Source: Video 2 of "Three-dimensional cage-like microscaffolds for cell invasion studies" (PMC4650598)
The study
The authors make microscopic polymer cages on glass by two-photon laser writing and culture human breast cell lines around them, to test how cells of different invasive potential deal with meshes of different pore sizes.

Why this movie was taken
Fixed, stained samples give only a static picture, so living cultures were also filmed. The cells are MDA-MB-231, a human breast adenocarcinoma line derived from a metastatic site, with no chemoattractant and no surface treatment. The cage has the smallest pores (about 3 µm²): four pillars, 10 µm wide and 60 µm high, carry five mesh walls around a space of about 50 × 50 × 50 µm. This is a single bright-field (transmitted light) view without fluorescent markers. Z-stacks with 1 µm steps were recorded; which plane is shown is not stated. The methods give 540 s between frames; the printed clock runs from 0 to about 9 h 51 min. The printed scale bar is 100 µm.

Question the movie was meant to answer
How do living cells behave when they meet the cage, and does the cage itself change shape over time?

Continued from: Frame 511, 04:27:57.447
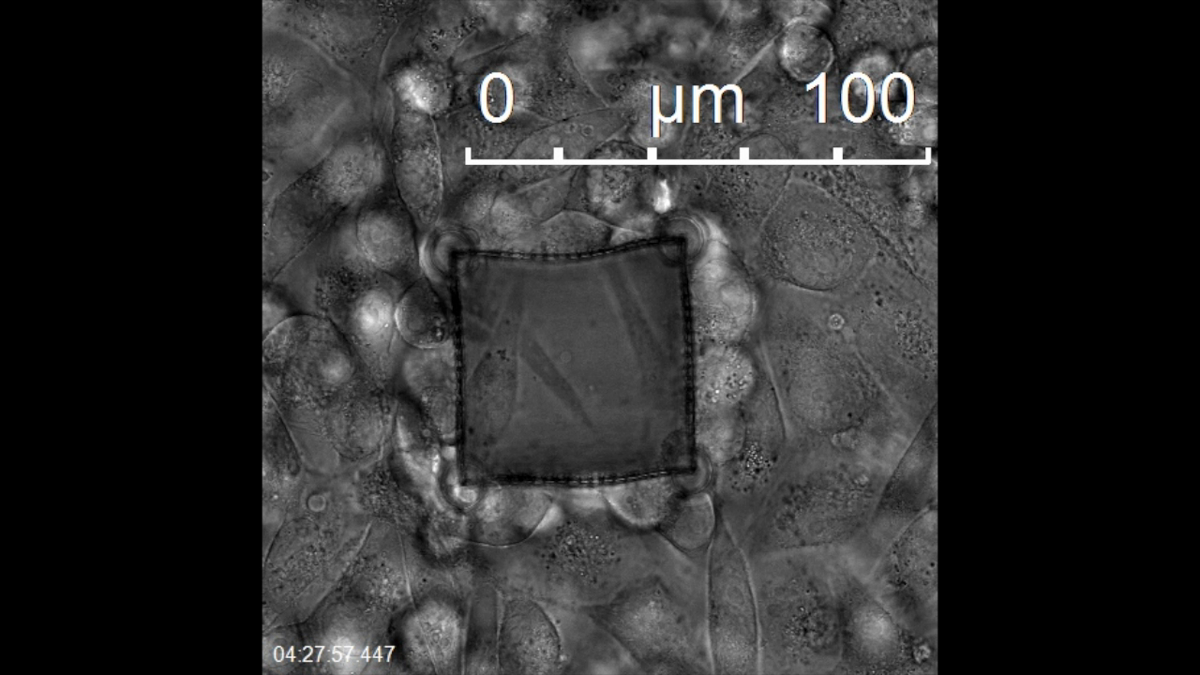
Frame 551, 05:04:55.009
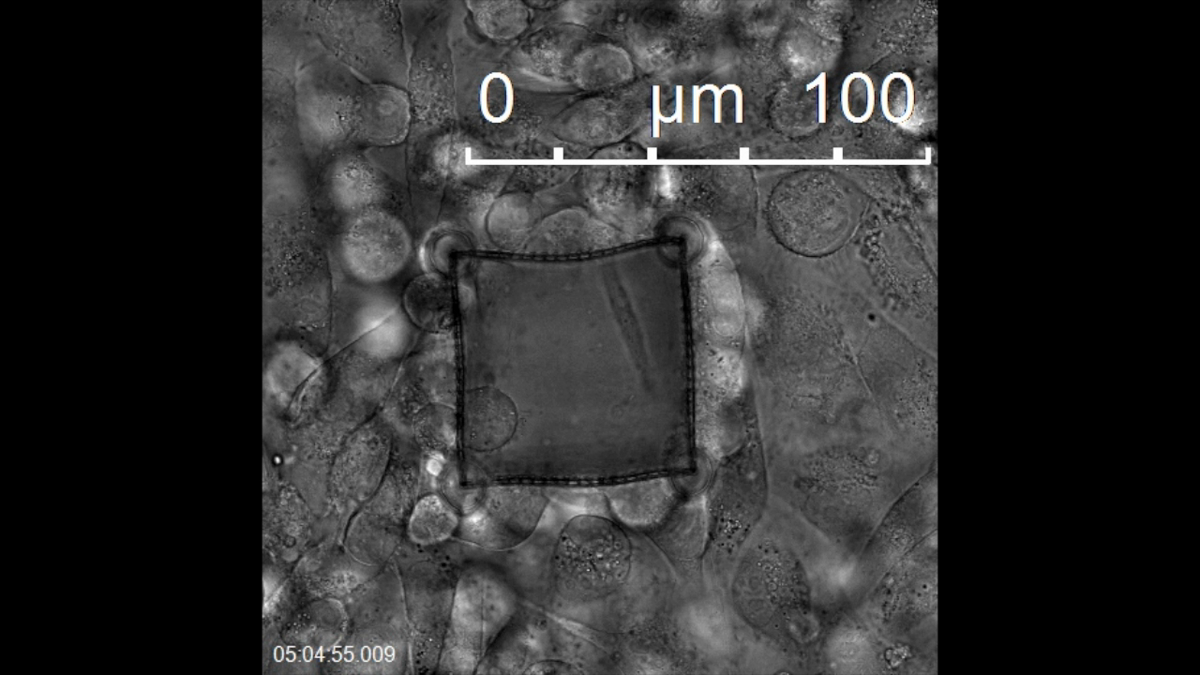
The cell's foothold inside the cage rounds up a second time, so the dome seen near 01:13 was not a one-off. The granular teardrop keeps its taper toward the farther pillar until 04:55, then becomes a smooth, granular dome about 12-13 µm across within nine minutes. Probably the tip's adhesions let go and cortical tension rounded the cytoplasm. A similar-sized rounded body lies directly across the mesh, fitting one cell pinched between two lobes, though neither neck nor internal nucleus is resolved.

Farther along this wall, another process is seen reaching about 10 µm inward at 04:37, beside a rounded outside cell. It rounds, turns pointed again by 04:55, and shrinks to a smooth lobe about 4 µm deep by 05:04. The central spindle vanishes as this process appears, so the spindle may have been its longer, retracting part; that link is a guess. The band from the adjoining wall persists, about 27 µm long and granular, and the corner patch is faint but still present.

Outside, the large polygonal neighbour rounds to about 20 µm within nine minutes, perhaps entering mitosis. The walls keep their curves.

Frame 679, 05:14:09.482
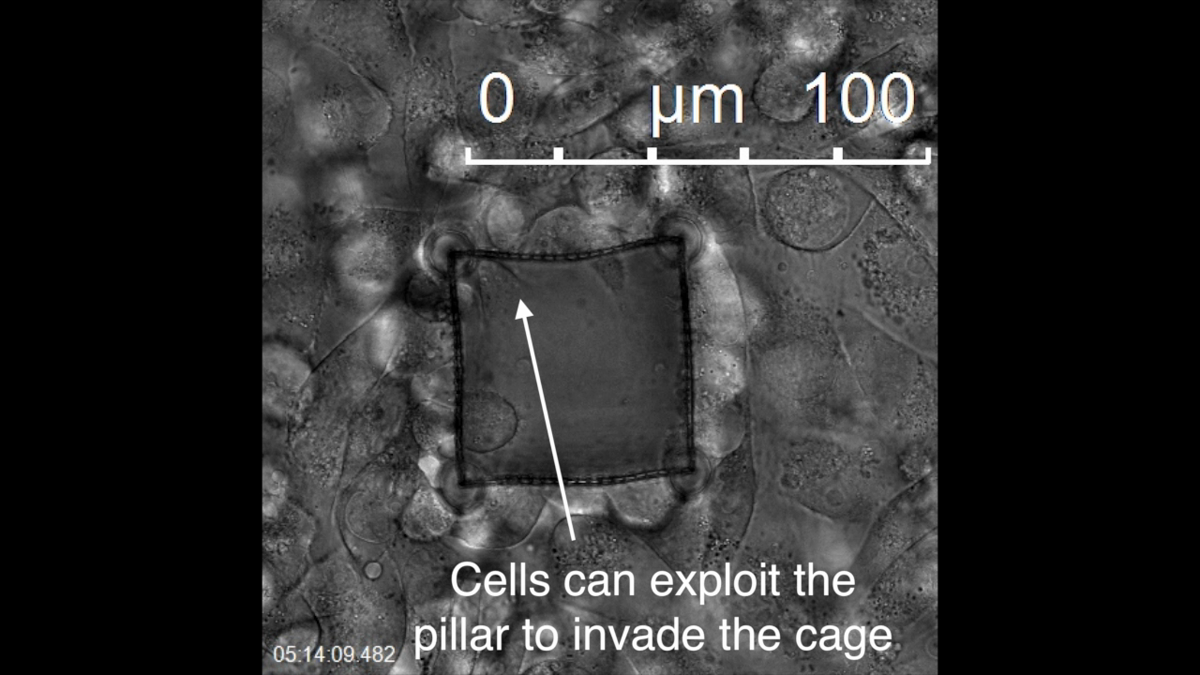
A cell is now sending a new granular process into the cage from the adjoining wall, right beside the pillar at the far end of the foothold's wall. Its granules and faint oblique edges reach roughly 10-15 µm inward from that mesh. The authors' label says cells exploit the pillar; a solid, broad surface probably offers better integrin grip than thin mesh bars. No nucleus or route through the mesh is resolved.

A second structure lies close by and should be kept apart: the smooth lobe left on the foothold's wall at 05:04 remains there, opposite the dark rounded cell outside, again like one cell pinched between two lobes.

The long oblique band inside the adjoining wall shortens from about 27 µm to a patch of about 6 µm at the mesh within nine minutes. That favours a wall-anchored process retracting, though refocusing could mimic it.

The main foothold stays a granular dome of about 12 µm, so its rounded state is stable over this interval. The large rounded neighbour shows no division, and the walls keep their curves.

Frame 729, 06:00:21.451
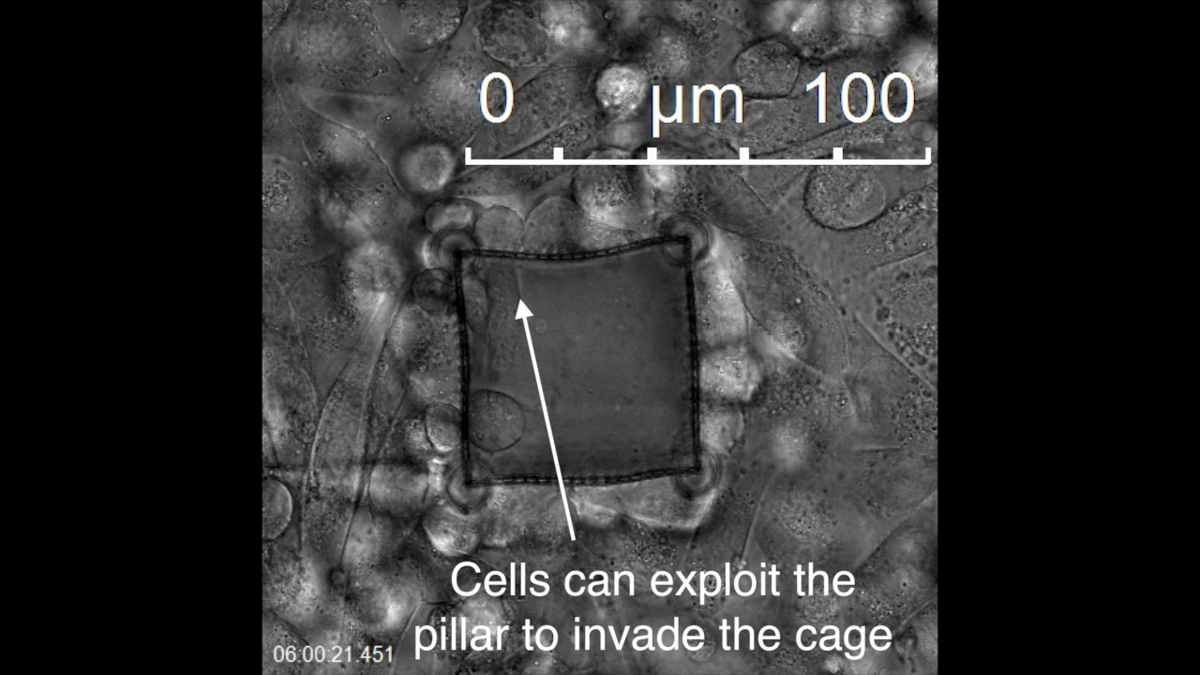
Two cells near the pillar are now inside in part, and both hold their ground. The granular process from the adjoining wall becomes a strip about 7 µm wide by 05:51, and its granules extend roughly 24 µm from the mesh by 06:00. Probably actin-driven extension carries organelles inward as it grips a surface. On the foothold's wall, directly across from the dark rounded body outside, the smooth lobe rounds to about 5 by 8 µm by 05:32, then draws out along the wall with a thin thread at its end by 05:41. The thread could be a retraction fibre or a fine new process; the connection through the pore is unresolved.

The older foothold stays a dome of about 12-13 µm with a smooth rim, so it is neither refilling nor withdrawing much. A rounded body across the mesh becomes clearer by 05:51, again fitting one cell pinched between two lobes. The band at the adjoining wall is gone, supporting retraction.

Outside, a broad cell narrows by 05:32 into a long spindle aligned toward the pillar. The large rounded neighbour remains undivided after nearly an hour, weakening my mitosis suggestion. The walls keep their curves.

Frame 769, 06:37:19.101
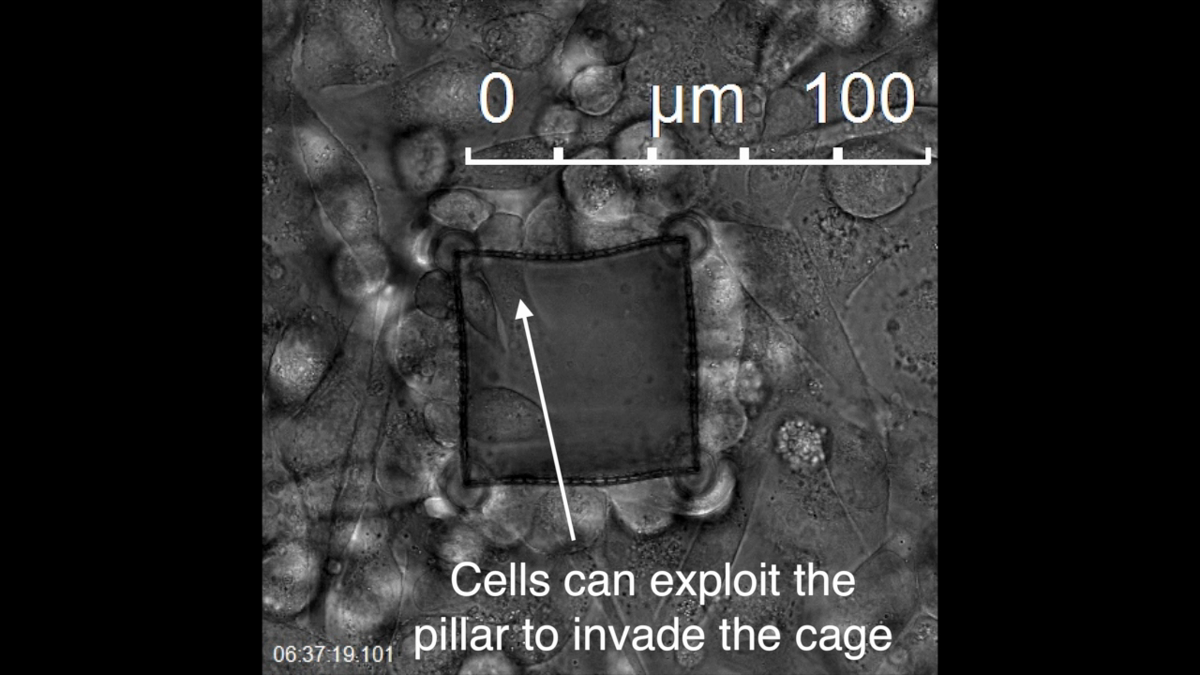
Cells that have breached the mesh are now extending inward instead of simply holding rounded footholds. The older dome elongates from about 13 to 17 µm, mostly in two steps by 06:09 and by 06:28, and its smooth tip becomes tapered. It stays granular while the rounded body across the mesh grows less distinct, which fits cytoplasm being drawn inward, though refocusing could blur that body. Unlike the earlier spreading, this growth points away from the wall, so actin is probably pushing a polarized front.

The lobe on the same wall near the pillar sharpens by 06:28 into a spindle about 17-20 µm long, its tip angled off the wall; its dark rounded body stays outside. A clear gap opens between it and the granular strip from the adjoining wall, showing that these are two processes. The strip's far edge grows longer and runs obliquely inward. No nucleus is identifiable inside.

Outside, a ball of vesicle-like bulges comes into view by 06:28 near where blurred rounded bodies had lain, and it stays so. It is probably an apoptotic, blebbing cell, although it may have settled into focus rather than changed within nine minutes. The walls keep their curves.

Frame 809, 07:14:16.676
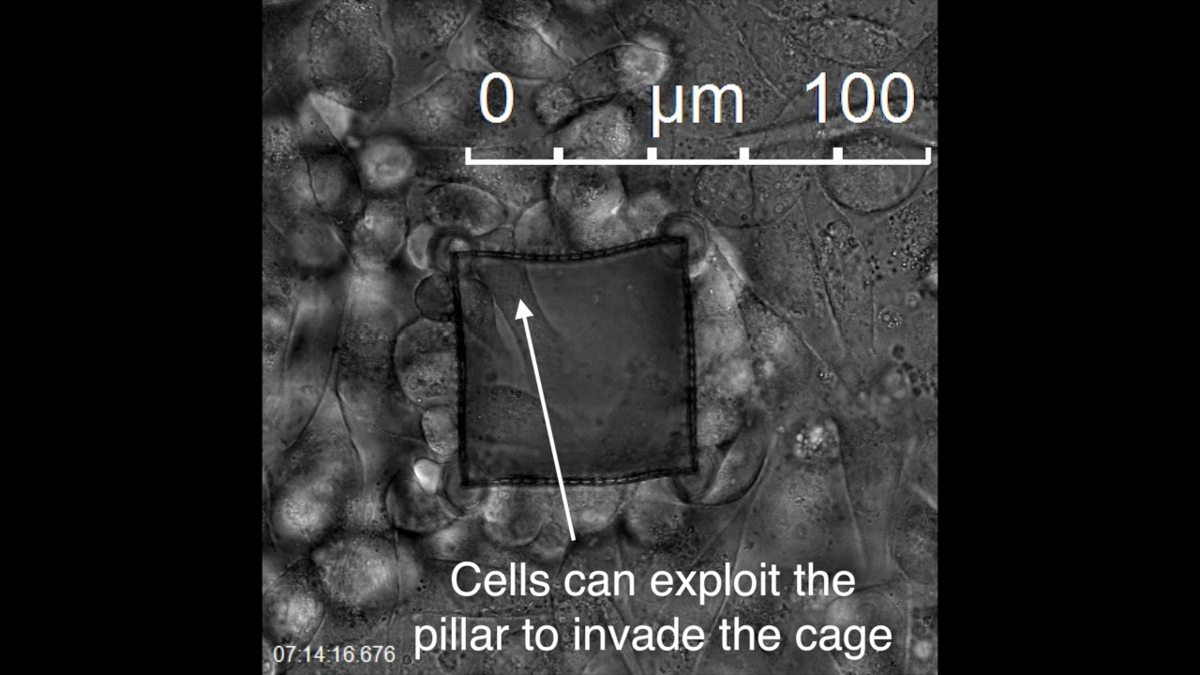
The granular strip from the adjoining wall is now a long inner process, crossing well into the cage beside the pillar. Its two oblique edges lengthen from 06:46 onward, about 8 µm apart near the mesh, and its granules spread more than 25 µm from that wall. Actin assembly is probably extending its front while organelles follow. Flat spread cells outside are sharp in the same plane, so a cell on the roof, tens of micrometres higher, is unlikely. The separate lobe on the foothold's wall keeps its tapered shape, and its rounded body stays outside.

The older foothold loses its tapered tip and flattens, its upper margin extending faintly to about 20 µm while its granules remain near the wall. This looks more like respreading than withdrawal. The oval body across the mesh persists and sharpens, so I was wrong to read its earlier fading as inward flow. No nucleus is identifiable inside.

Outside, a granular neighbour backs away from that wall by 07:14, while a crescent-shaped cell at the diagonally opposite pillar draws out a pointed extension. The blebbed cell shrinks, supporting apoptosis. The walls keep their curves.

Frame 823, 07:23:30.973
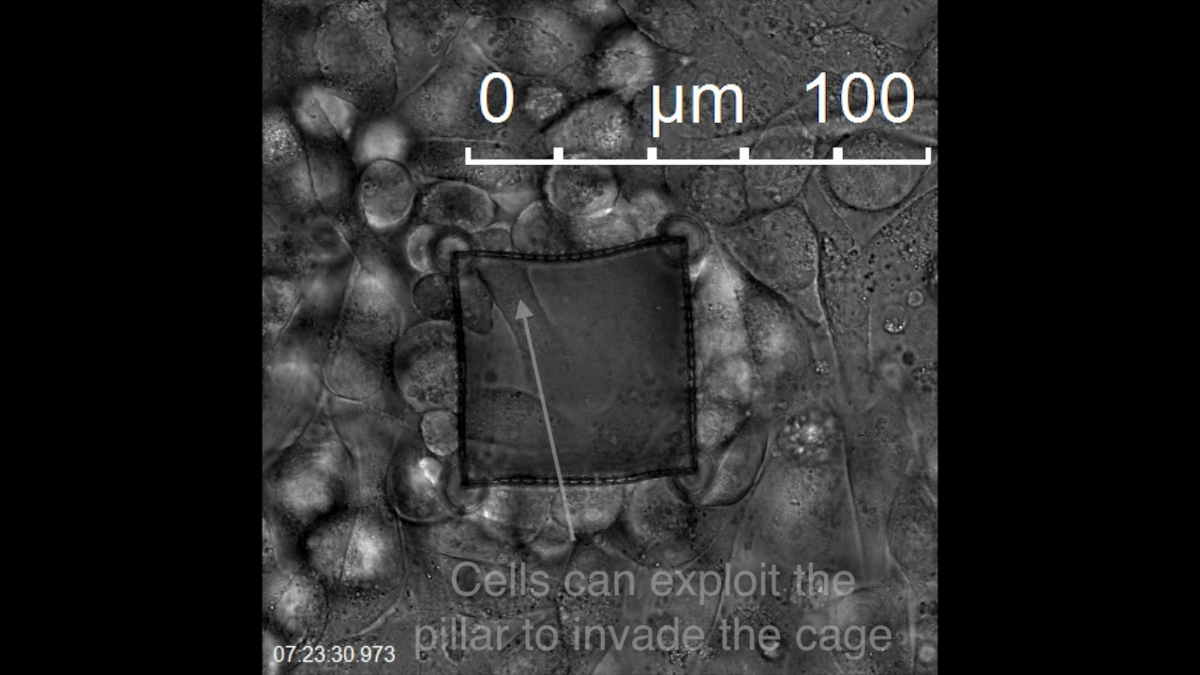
The lobe on the foothold's wall near the pillar gives up its long taper. In nine minutes the faint pointed process becomes a sharply bounded body about 7 by 13 µm with only a short point, directly across the mesh from the dark rounded body outside. The pairing fits one cell pinched between two lobes, probably with its tip adhesions released and cortical tension rounding the inner part. Outlines of several outside cells sharpen at the same time, so refocusing may exaggerate the change. The outer body does not clearly shrink, and no neck or internal nucleus is resolved.

The granular strip from the adjoining wall persists unchanged, its inner edge running toward the older foothold's margin. Since it keeps both edges while the lobe rounds, it is a separate process. The older foothold remains a broad granular sheet, about 17 µm from the wall, so its respreading has held.

Outside, the blebbed cell stays a vesicle cluster, now slightly looser. The walls keep their curves.

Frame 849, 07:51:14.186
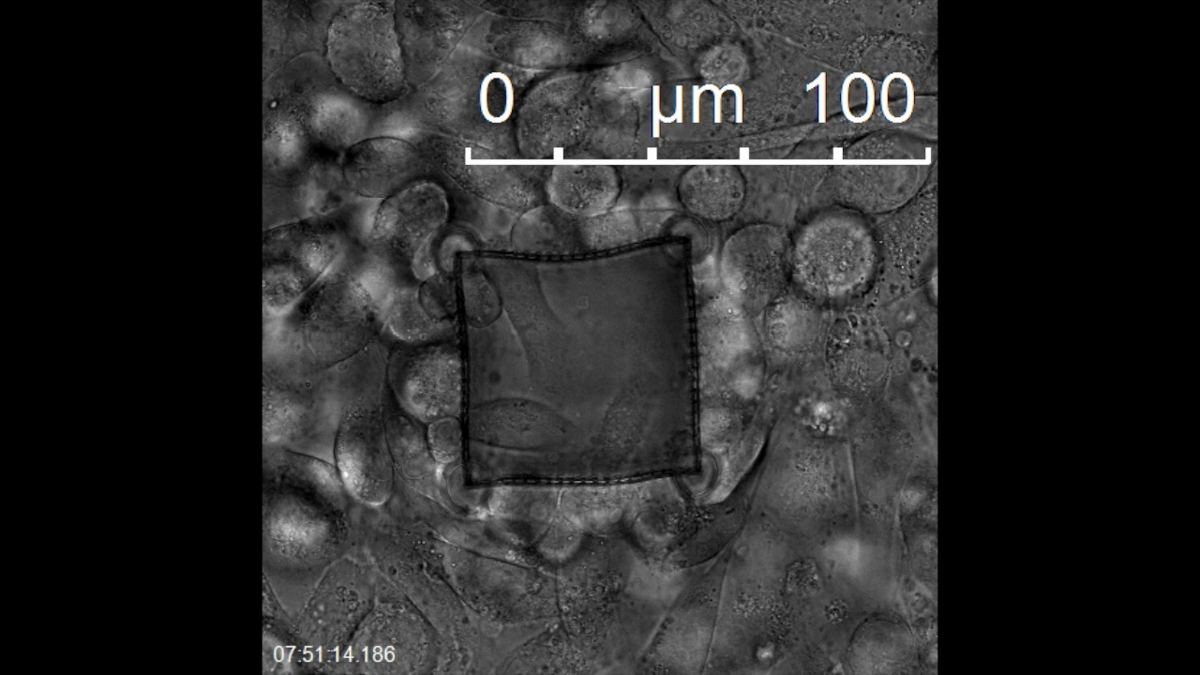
The older foothold's cell is changing its inner cytoplasm from a broad sheet into a polarized, leaf-shaped lobe. By 07:32 it gains a sharp lower margin and a tapered tip about 23 µm inside the wall, then holds this shape. Loss of side adhesions with continued grip at the tip would explain it, though better focus may sharpen the outline. The oval body across the mesh keeps its size and no nucleus is identifiable inside.

Near the pillar, the smaller lobe loses its pointed end by 07:32 and stays smooth, about 7 by 12 µm, as cortical tension would produce. The granular strip from the adjoining wall is now plain: two firm edges about 9-10 µm apart enclose granules spread over roughly 27 µm, so this cell has carried much cytoplasm inside and keeps it there. A faint granular patch farther inside lacks a visible link to any wall, so a cell above or below remains possible.

Outside, a spread polygonal neighbour rounds within nine minutes to a sphere about 18 µm across, perhaps entering mitosis, but no division is seen. The walls keep their curves.

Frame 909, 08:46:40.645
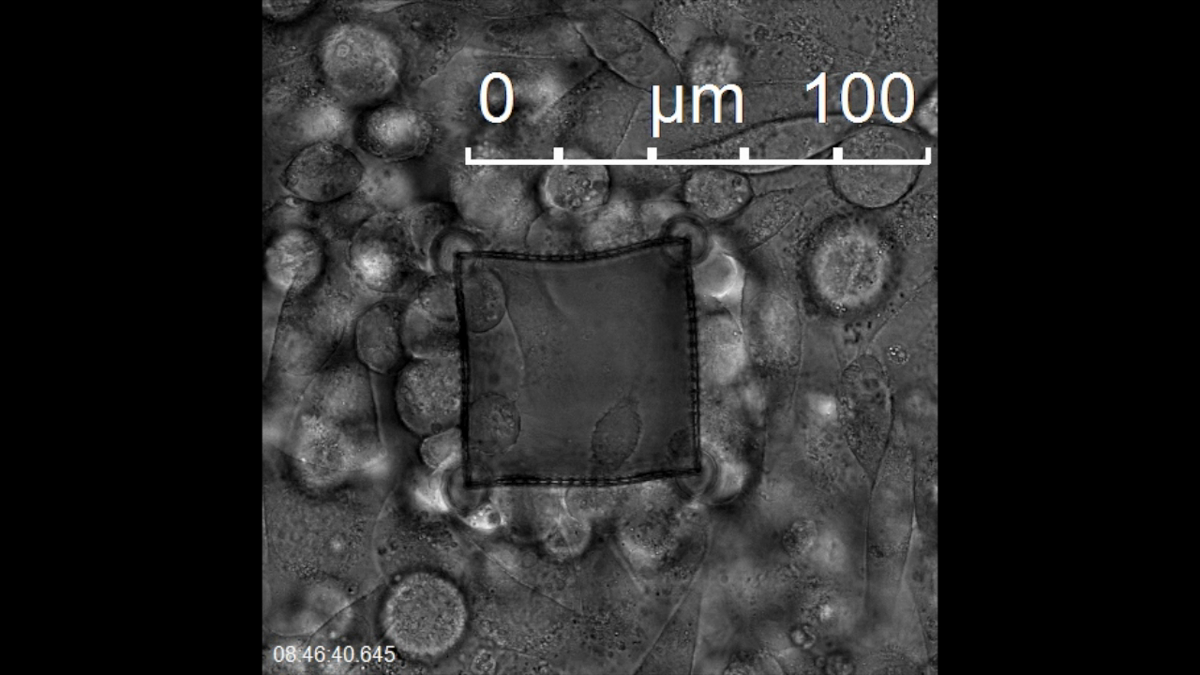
The older foothold's cell holds its pointed lobe for about 46 minutes, then loses it in a third rounding. By 08:46 the roughly 23 µm leaf shape is a compact granular body about 11 by 13 µm against the wall. Probably the tip's adhesions failed and cortical tension pulled the cytoplasm back; no nucleus is identifiable inside.

Near the pillar, the smaller lobe persists at about 8 by 13 µm while the dark body across the mesh becomes smaller and indistinct from 08:18. That suits cytoplasm passing inward, but the lobe gains little, so overlap or refocusing could explain it. The granular strip from the adjoining wall stays spread throughout, so adhesion holds there while the foothold fails.

The faint patch farther inside sharpens by 08:00 into a leaf-shaped profile about 20 µm long, tapering toward the wall near the foothold, later a shorter oval of 10 by 16 µm that reaches the mesh. This makes another entry plausible, though no passage through the pore is resolved. In the nearby corner, the old patch is a small dark dome.

Outside, the cell extended at the diagonally opposite pillar withdraws its tail by 08:28. Another spread cell rounds by 08:37, and the earlier sphere remains undivided. The walls keep their curves.

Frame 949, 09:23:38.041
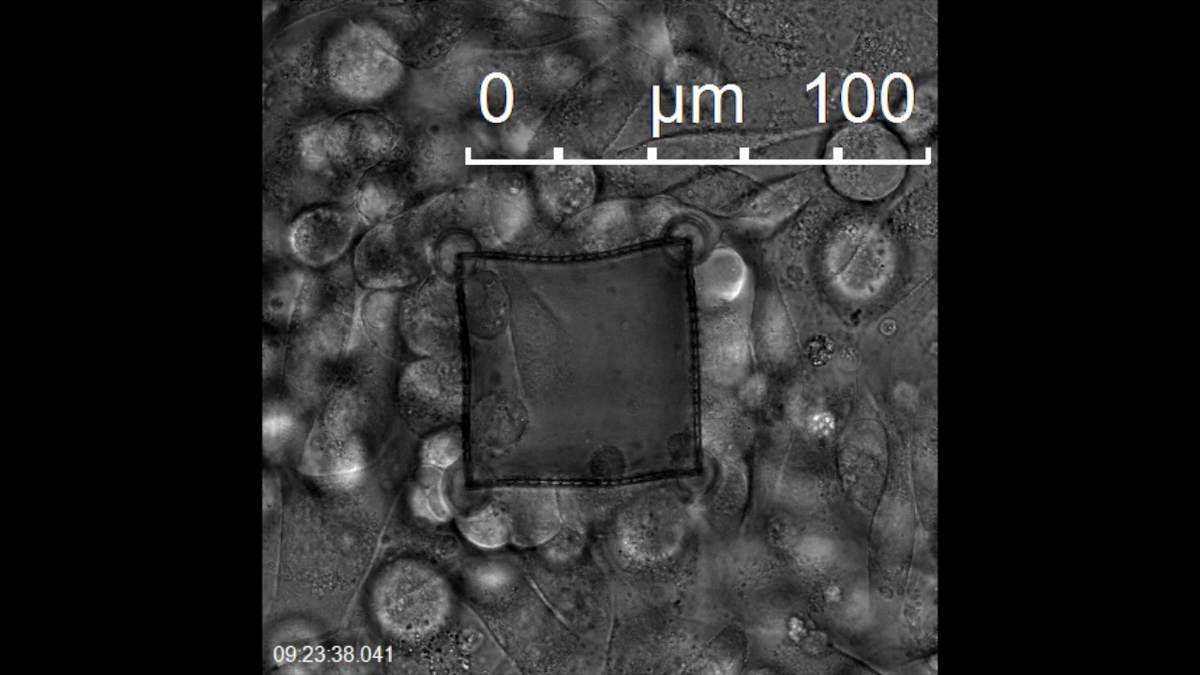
The leaf-shaped protrusion collapses back onto its wall, which makes a real entry through the mesh more likely than a cell lying above or below. Between 08:46 and 08:55 the 10 by 16 µm profile becomes a dome of about 8 µm against the mesh, and stays there. The speed suggests that its inner adhesions let go and cortical tension drew the cytoplasm back, perhaps partly through the pore, although no neck is resolved.

The other inner lobes persist. The older foothold rounds further, then by 09:23 has an irregular, slightly pointed inner edge, possibly the start of respreading. The granular strip from the adjoining wall remains spread and broadens, and from about 09:14 a pale oval with a darker spot can be made out in it. This could be a nucleus, which would mean a cell mostly inside, but contrast is too weak to be sure.

Outside the smaller lobe, a cell spreads around the pillar from 08:55 and forms a smooth, wrapped body with a bulbous end, consistent with gripping its broad surface. Two rounded neighbours show a straight central line. At 09:14 the line in one runs past the sphere's rim, so it is more likely the edge of an overlapping cell than a metaphase plate. The walls keep their curves.

